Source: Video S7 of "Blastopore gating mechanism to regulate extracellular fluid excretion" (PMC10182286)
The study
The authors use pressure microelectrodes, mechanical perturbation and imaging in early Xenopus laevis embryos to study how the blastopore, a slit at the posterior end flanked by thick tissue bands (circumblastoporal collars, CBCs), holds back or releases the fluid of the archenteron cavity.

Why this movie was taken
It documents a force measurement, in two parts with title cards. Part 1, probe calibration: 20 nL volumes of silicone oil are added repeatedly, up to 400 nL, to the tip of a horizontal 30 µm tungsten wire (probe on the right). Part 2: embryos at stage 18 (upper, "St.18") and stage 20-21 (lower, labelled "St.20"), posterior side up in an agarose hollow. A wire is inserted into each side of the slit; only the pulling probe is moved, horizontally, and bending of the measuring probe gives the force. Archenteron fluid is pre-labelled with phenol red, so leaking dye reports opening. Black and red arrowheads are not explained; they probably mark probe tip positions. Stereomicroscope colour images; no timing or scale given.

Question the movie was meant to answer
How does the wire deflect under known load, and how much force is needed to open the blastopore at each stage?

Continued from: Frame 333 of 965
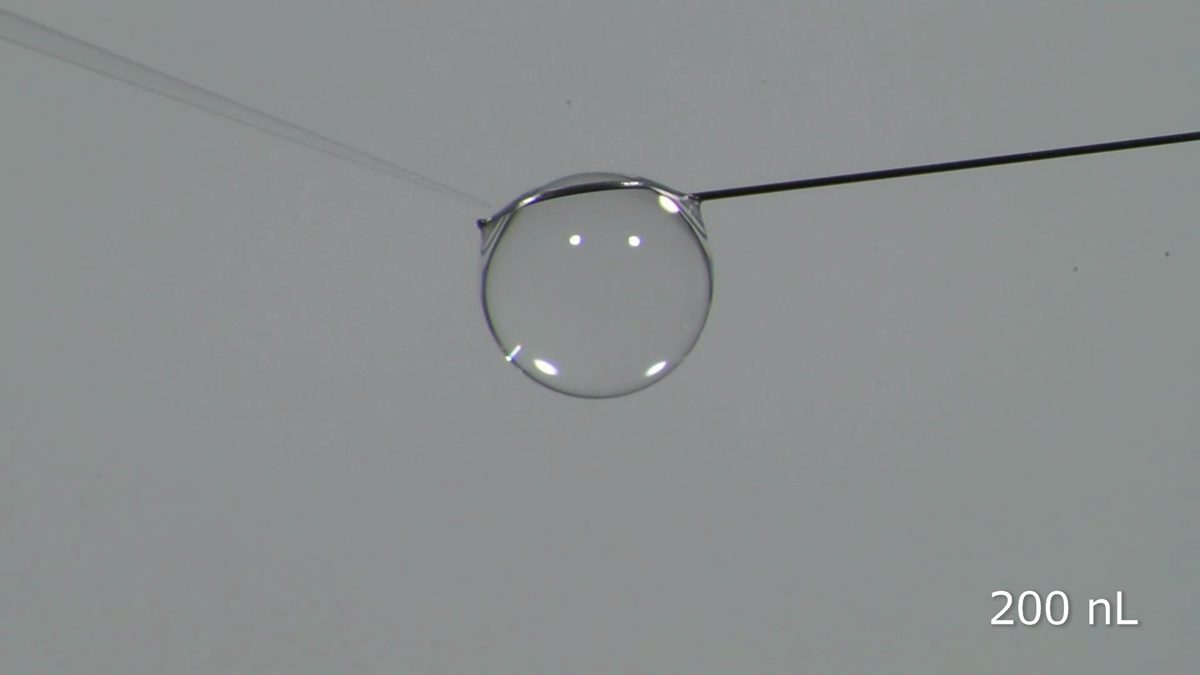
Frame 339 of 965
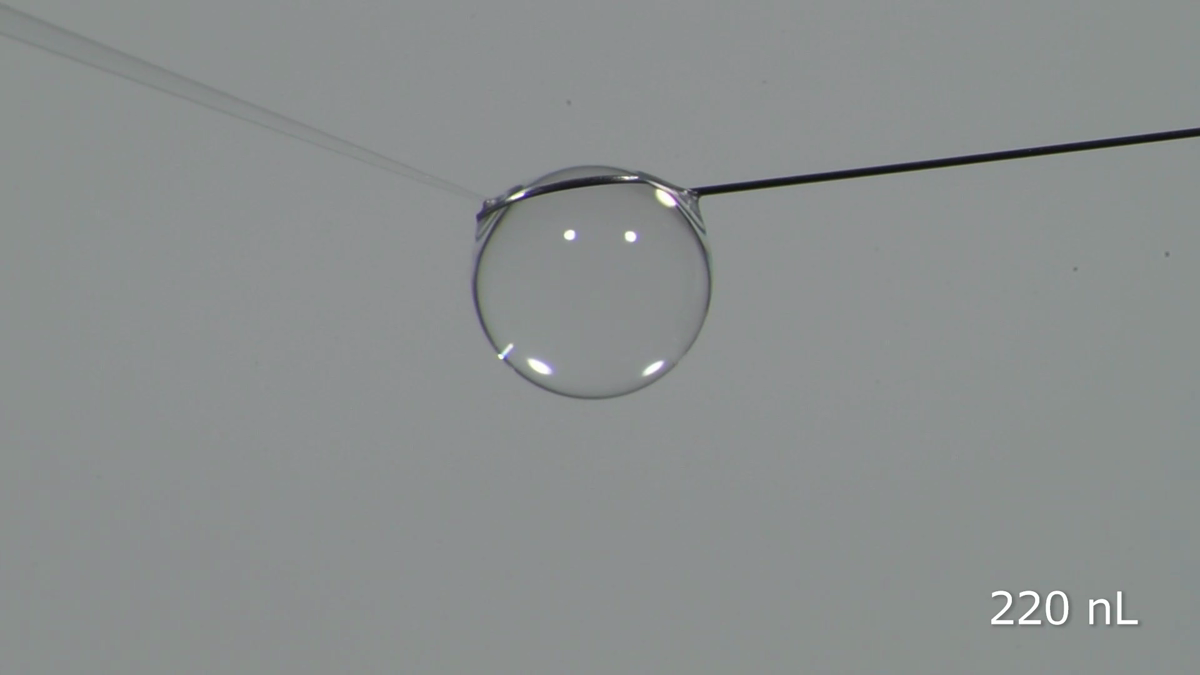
The measuring wire receives its eleventh dose while the pipette holds it up, so 220 nL is not yet a force that can be compared with the collars' pull. The order is clear: contact first lifts the tip by roughly one wire width while the drop keeps its size, then the drop swells and its lower edge descends. Lift before growth further supports capillary pull by the pipette, rather than any change in the wire's stiffness.

The drop ends about 3 to 4% wider, the increase expected for 20 nL added to 200 nL, so this dose is probably nearly or fully delivered. The "220 nL" label is already up before the swelling, so it marks the start of delivery here. During swelling, the exposed wire beside the drop sinks by about 4 µm, nearly the response of a free wire to 20 nL. The wire thus takes most of the added 0.2 µN while the pipette keeps up a roughly constant lift. The usable reading must await release, and the blastopore remains untested.

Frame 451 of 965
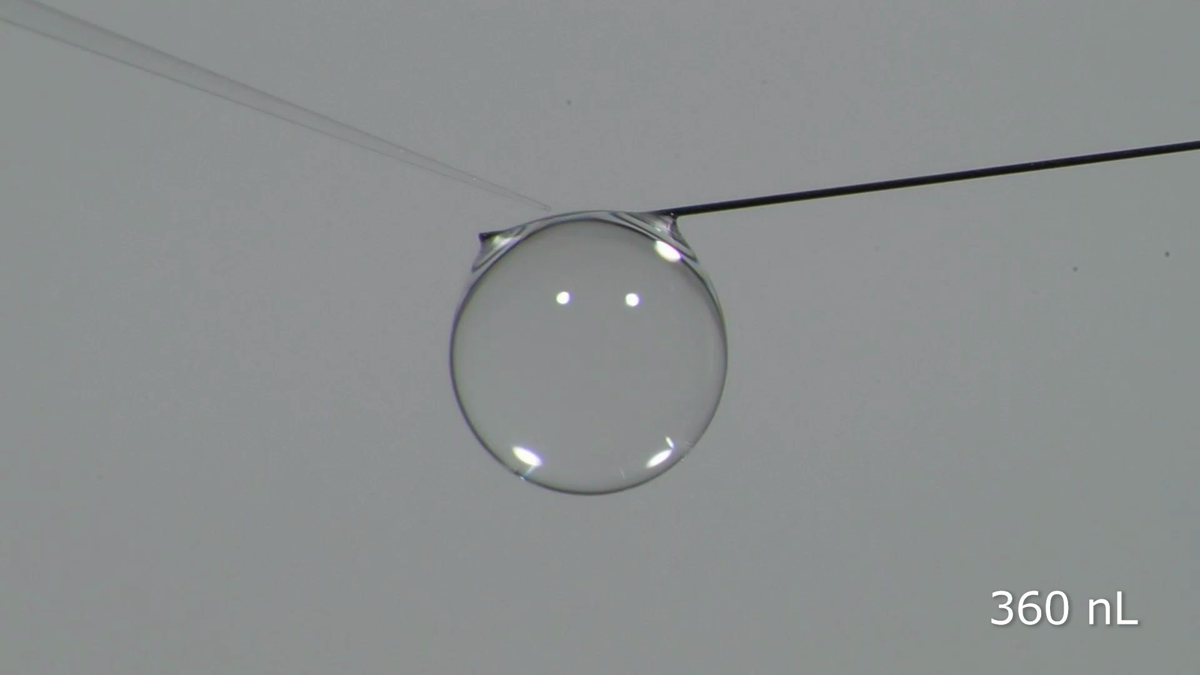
The sensor that will report the collars' resistance is still behaving as a linear spring, now at about 3.4 µN on the earlier density guess. Between moments when the pipette is clear or not lifting the wire, at 240 and about 340–360 nL, the tip sinks by roughly one wire width (about 30 µm) for some 1 µN of added weight. That is close to the 0.03 µN per µm estimated at 120 nL, with no visible softening or permanent kink. The drop's centre creeps slightly toward the tip as it grows, so the lever arm lengthens a little.

Each dose is still delivered during a contact that lifts the tip by about a wire width, and at 300 and 320 nL these moments are not force readings, although the tip falls free after each. The 360 nL dose follows the same order: the drop widens by about 2%, as a full dose predicts, while the tip is held up, and the tip then falls. The pipette now overlies the drop without lifting it, so this is close to a free reading. If the collars bend this wire within the same range, their force can be read without extrapolation. The blastopore remains untested.

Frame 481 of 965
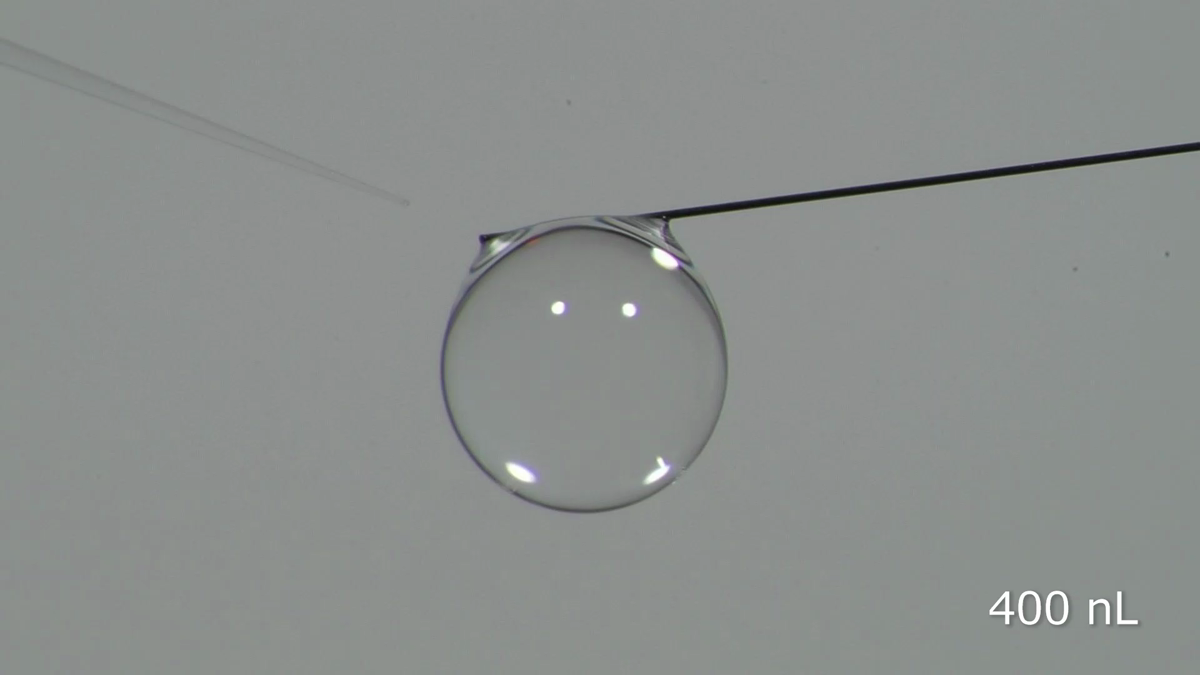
The measuring wire now holds its full planned load unaided, so the calibration reaches its top: 400 nL, or roughly 3.8 µN on the earlier density guess. For the last two doses, pipette contact lifts the tip by more than a wire width, and withdrawal lets it fall. Once free at 400 nL, the tip holds level with no visible creep, and the drop is about 3% wider than at 360 nL, close to what 40 nL more oil predicts.

Between the last free positions, the tip sinks only about a third of a wire width, perhaps 10 µm, for nearly 0.4 µN. From bare to fully loaded it has sunk about four wire widths, 105–120 µm, so the whole range averages 0.03–0.036 µN per µm and the spring shows no sign of yielding.

Bending within this range can therefore be turned into force, provided the collars load the wire at a comparable place: the oil hangs about 0.3 mm behind the tip, and a force nearer the end would bend it somewhat more. The blastopore itself remains untested.

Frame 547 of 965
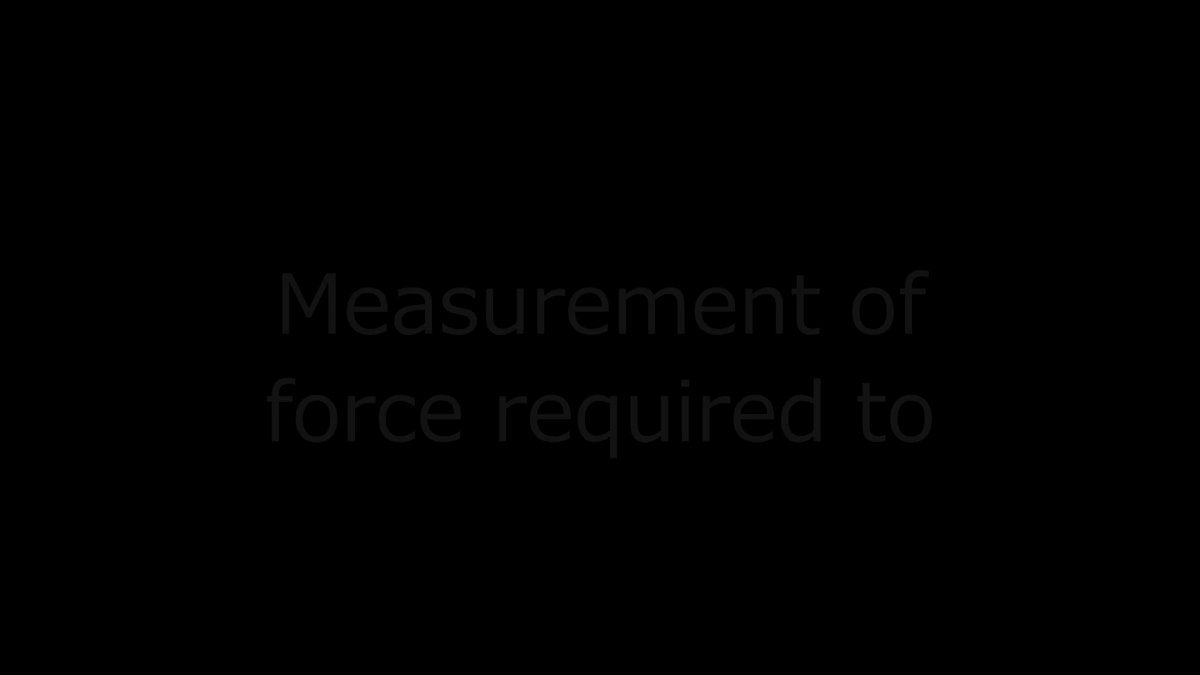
The blastopore has still not been tested. The calibration has ended and the dim new title, so far reading "Measurement of force required to", turns to the embryo, so this interval shows nothing new about the collars. The calibration stopped without an unloading step, so a small permanent bend in the wire cannot be excluded.

When the embryos appear, the wire's bending will report the tension passed across the slit, while escaping phenol red will report failure of the seal. If the collars stretch before they part, bending should build up before dye escapes. A stage 20–21 closure that bends the wire further before leaking would suggest a stronger gate, though bending alone would not tell adhesion from stiffness or contractility.

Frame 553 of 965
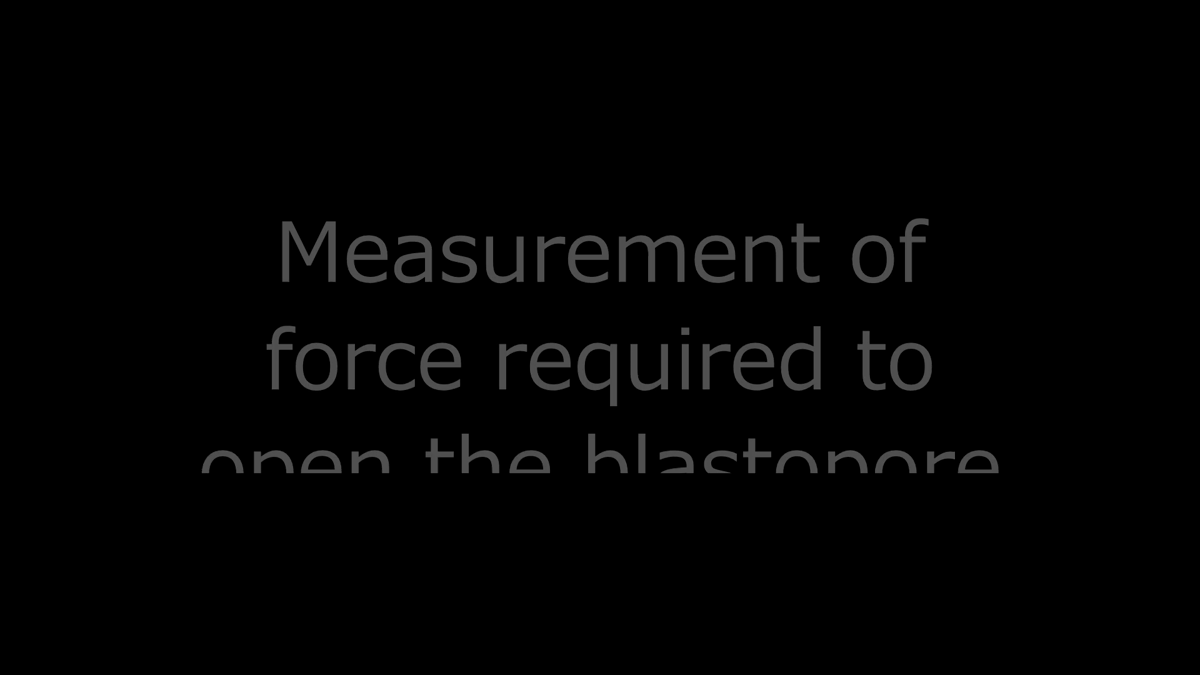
The blastopore is still out of view and no pull has begun; the second title has only brightened and gained its last line, "open the blastopore", so this interval carries no information about the collars' strength or the seal.

The completed title confirms that the coming recordings concern opening itself. One point will matter when they start: the measuring wire is compliant, so part of the pulling probe's travel will go into bending it and moving the whole slit sideways, and only the growing distance between the two tips will show how far the lips have been parted. The agarose hollow may also take some of the load if the embryo presses against its wall, in which case the measuring wire would not report the full pulling force.

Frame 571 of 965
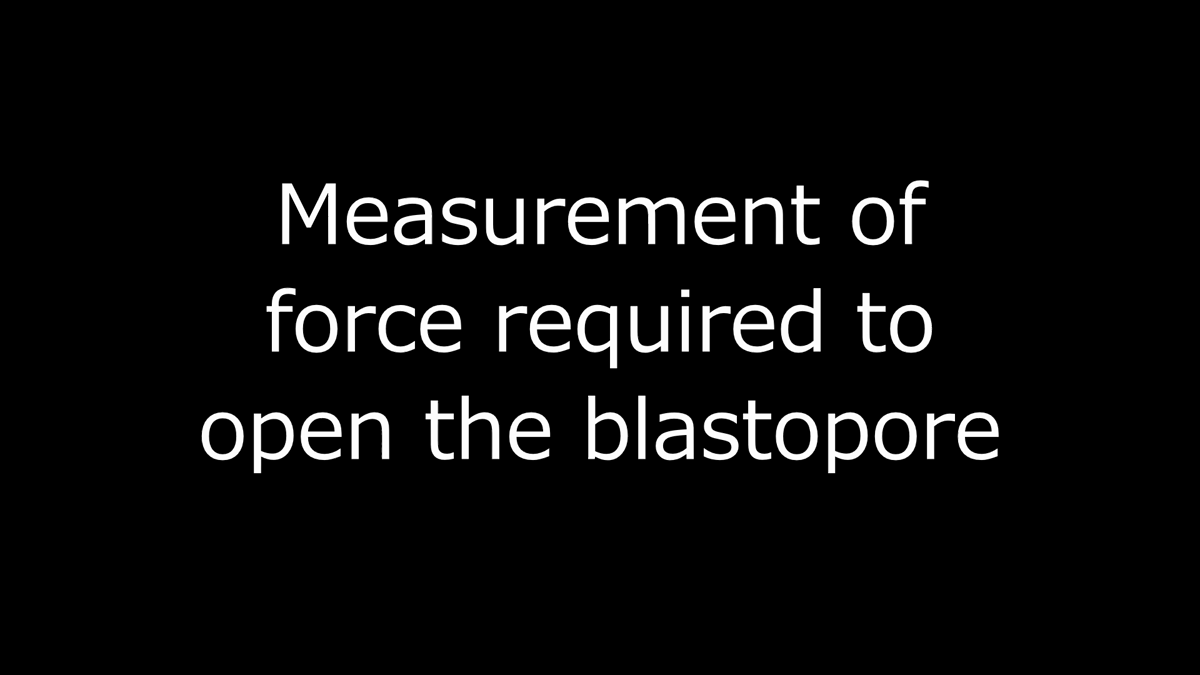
The blastopore remains unseen and unloaded: the title for the opening test has simply reached full brightness, so this interval reveals nothing about the collars' resistance or the seal they form.

The first view of each embryo will need to serve as its own baseline. A wire must be set into the tissue on each side of the slit before any pull, and that alone may disturb the lips or let some archenteron fluid escape. Phenol red already outside the embryo at the start would therefore not show that force had opened the gate; only dye appearing or increasing as the pulling probe moves would. Fluid lost early would also probably lower the cavity pressure that helps push the lips apart, so the pull needed afterward could overestimate what an intact embryo's collars withstand.

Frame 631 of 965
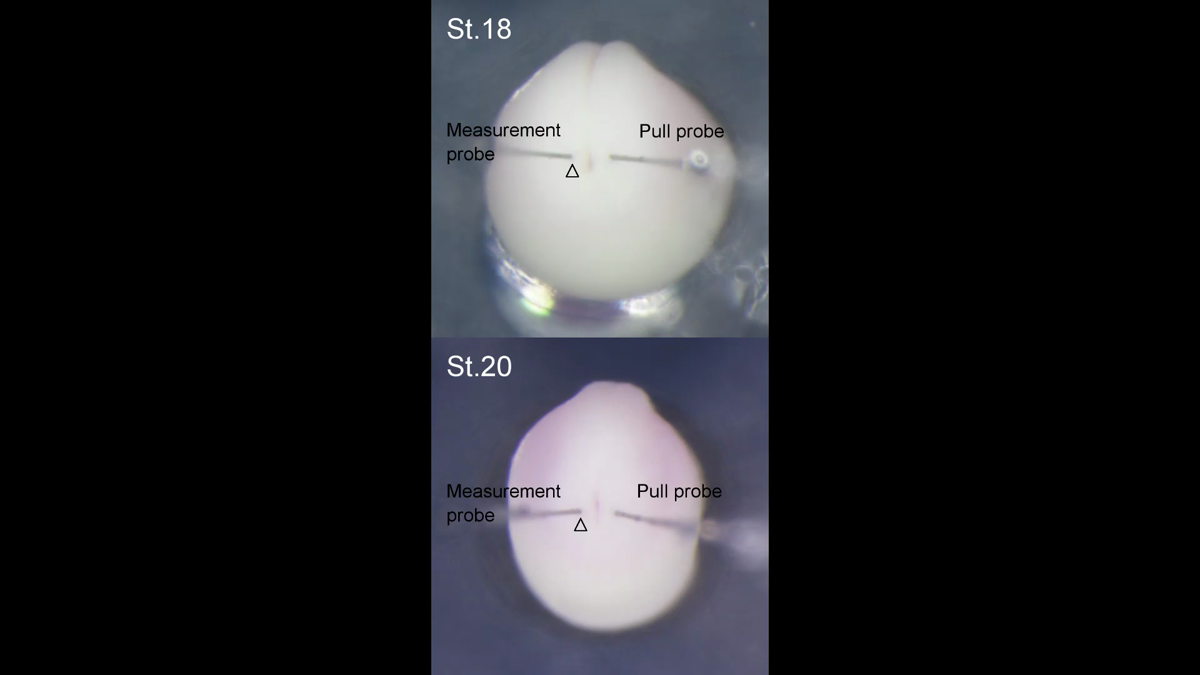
Both blastopores are at rest and shut, each a short, narrow midline slit with a wire tip on either side, and no dye plume escapes. The slits lie below the dorsal midline, where the stage 18 neural folds still frame a groove and the older embryo shows a smoother ridge, consistent with further neural closure. The older embryo also looks narrower end-on, perhaps because its body axis has extended.

Phenol red tints the older embryo's dorsolateral flanks, probably showing through thinner walls over the archenteron, while the ventral side stays pale, presumably because yolk-rich endoderm lies there. The faint tint along its slit could be dye between the lips, but without spread outside it does not show failure.

The visible tips end roughly 70–110 µm to each side of the slits, taking the wire as 30 µm thick, so the wires probably engage the collars rather than the lips' inner faces, or have not yet been inserted. The open arrowheads mark the measuring tips' starting positions, so neither closure's strength has been tested yet.

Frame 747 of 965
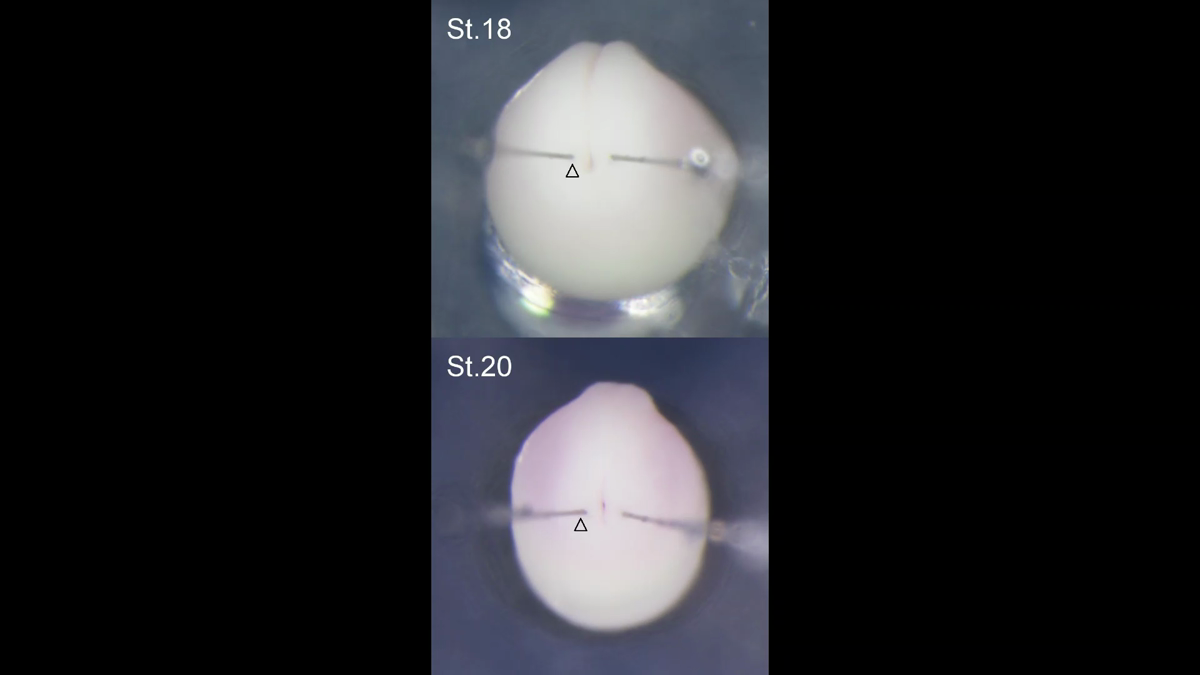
The stage 20–21 closure is now carrying a pull across the slit, while the stage 18 blastopore remains essentially unmoved. In the older embryo, the slit and both collars travel toward the pull probe, and the measuring tip follows them past its starting mark. The collars therefore transmit force rather than separating at once. The pulling tip moves about one and a half times as far as the measuring tip, so the tissue between them stretches by a little under a tenth. The dorsal ridge and the flanks shift too, by roughly a third to two-thirds of the slit's travel, so part of the motion is the embryo shifting or tilting in its hollow and only the rest is local deformation.

The slit becomes darker and more distinct, perhaps because its lips are starting to part and expose dye-tinted fluid, but no phenol red spreads outside. The seal thus appears to hold through this initial deformation.

If the wires are near-vertical out of view, as their blurred outer ends suggest, the measuring wire could bend along the pull. Its displacement, about 20–25 µm, would suggest roughly 0.7–0.8 µN, with considerable uncertainty.

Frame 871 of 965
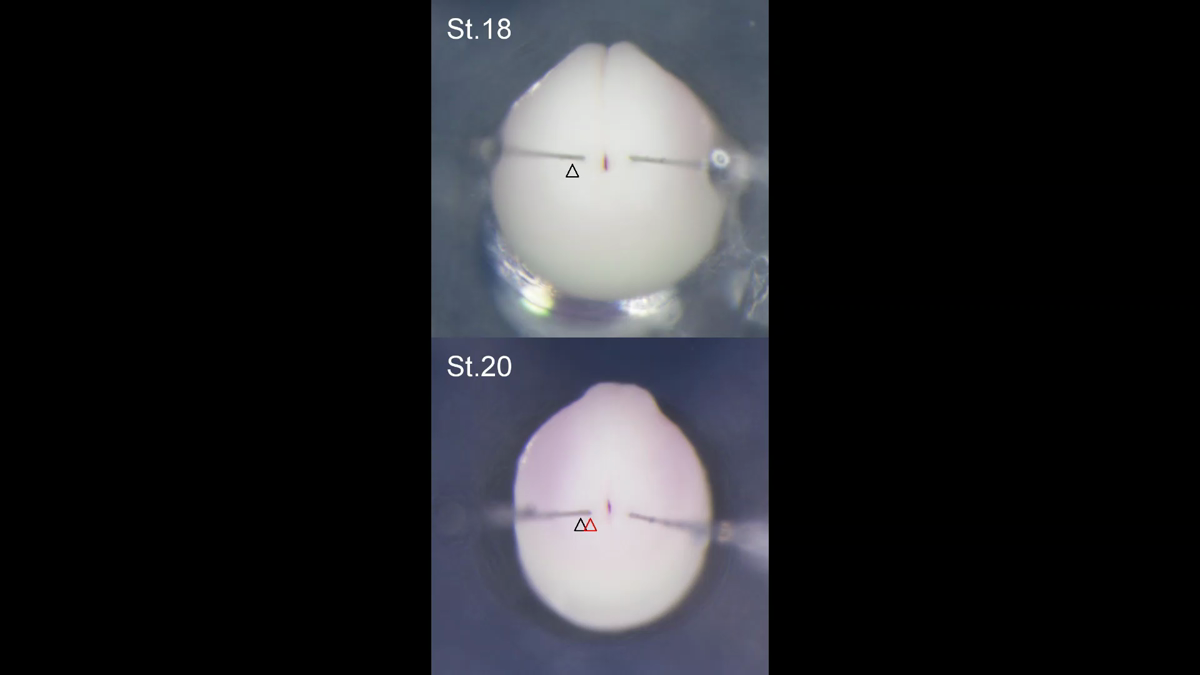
Both blastopores yield in this interval, the stage 20–21 one first. In the older embryo the collars carry the measuring tip further until, in the last steps of the pull, the two tips spread more abruptly and phenol red strengthens sharply between the lips. A red arrowhead then appears at the measuring tip, so it probably marks the position scored as opening. From then on this embryo is shown as a held image, so it tells nothing about creep or later leakage.

The stage 18 collars begin to load their wire at the start of the interval; the recording pauses while the older embryo is marked, then the drag resumes. The gap between tips widens only about two-thirds as far as the measuring tip travels, and phenol red shows in the slit only in the last quarter. Tissue tension therefore builds before the lips part. The neural groove follows almost as far as the slit and the dorsal flanks follow too, while the ventral side barely moves, so the embryo probably tilts or its dorsal tissue shears along with the collars.

The measuring tips end about 65–75 µm from their starting points at stage 18 and 50–55 µm at stage 20–21, suggesting roughly 2–2.5 and 1.5–2 µN. That gives no sign of a stronger stage 20–21 gate. No plume spreads outside up to the point of opening, so the arrowhead probably records visible parting of the lips rather than outflow.

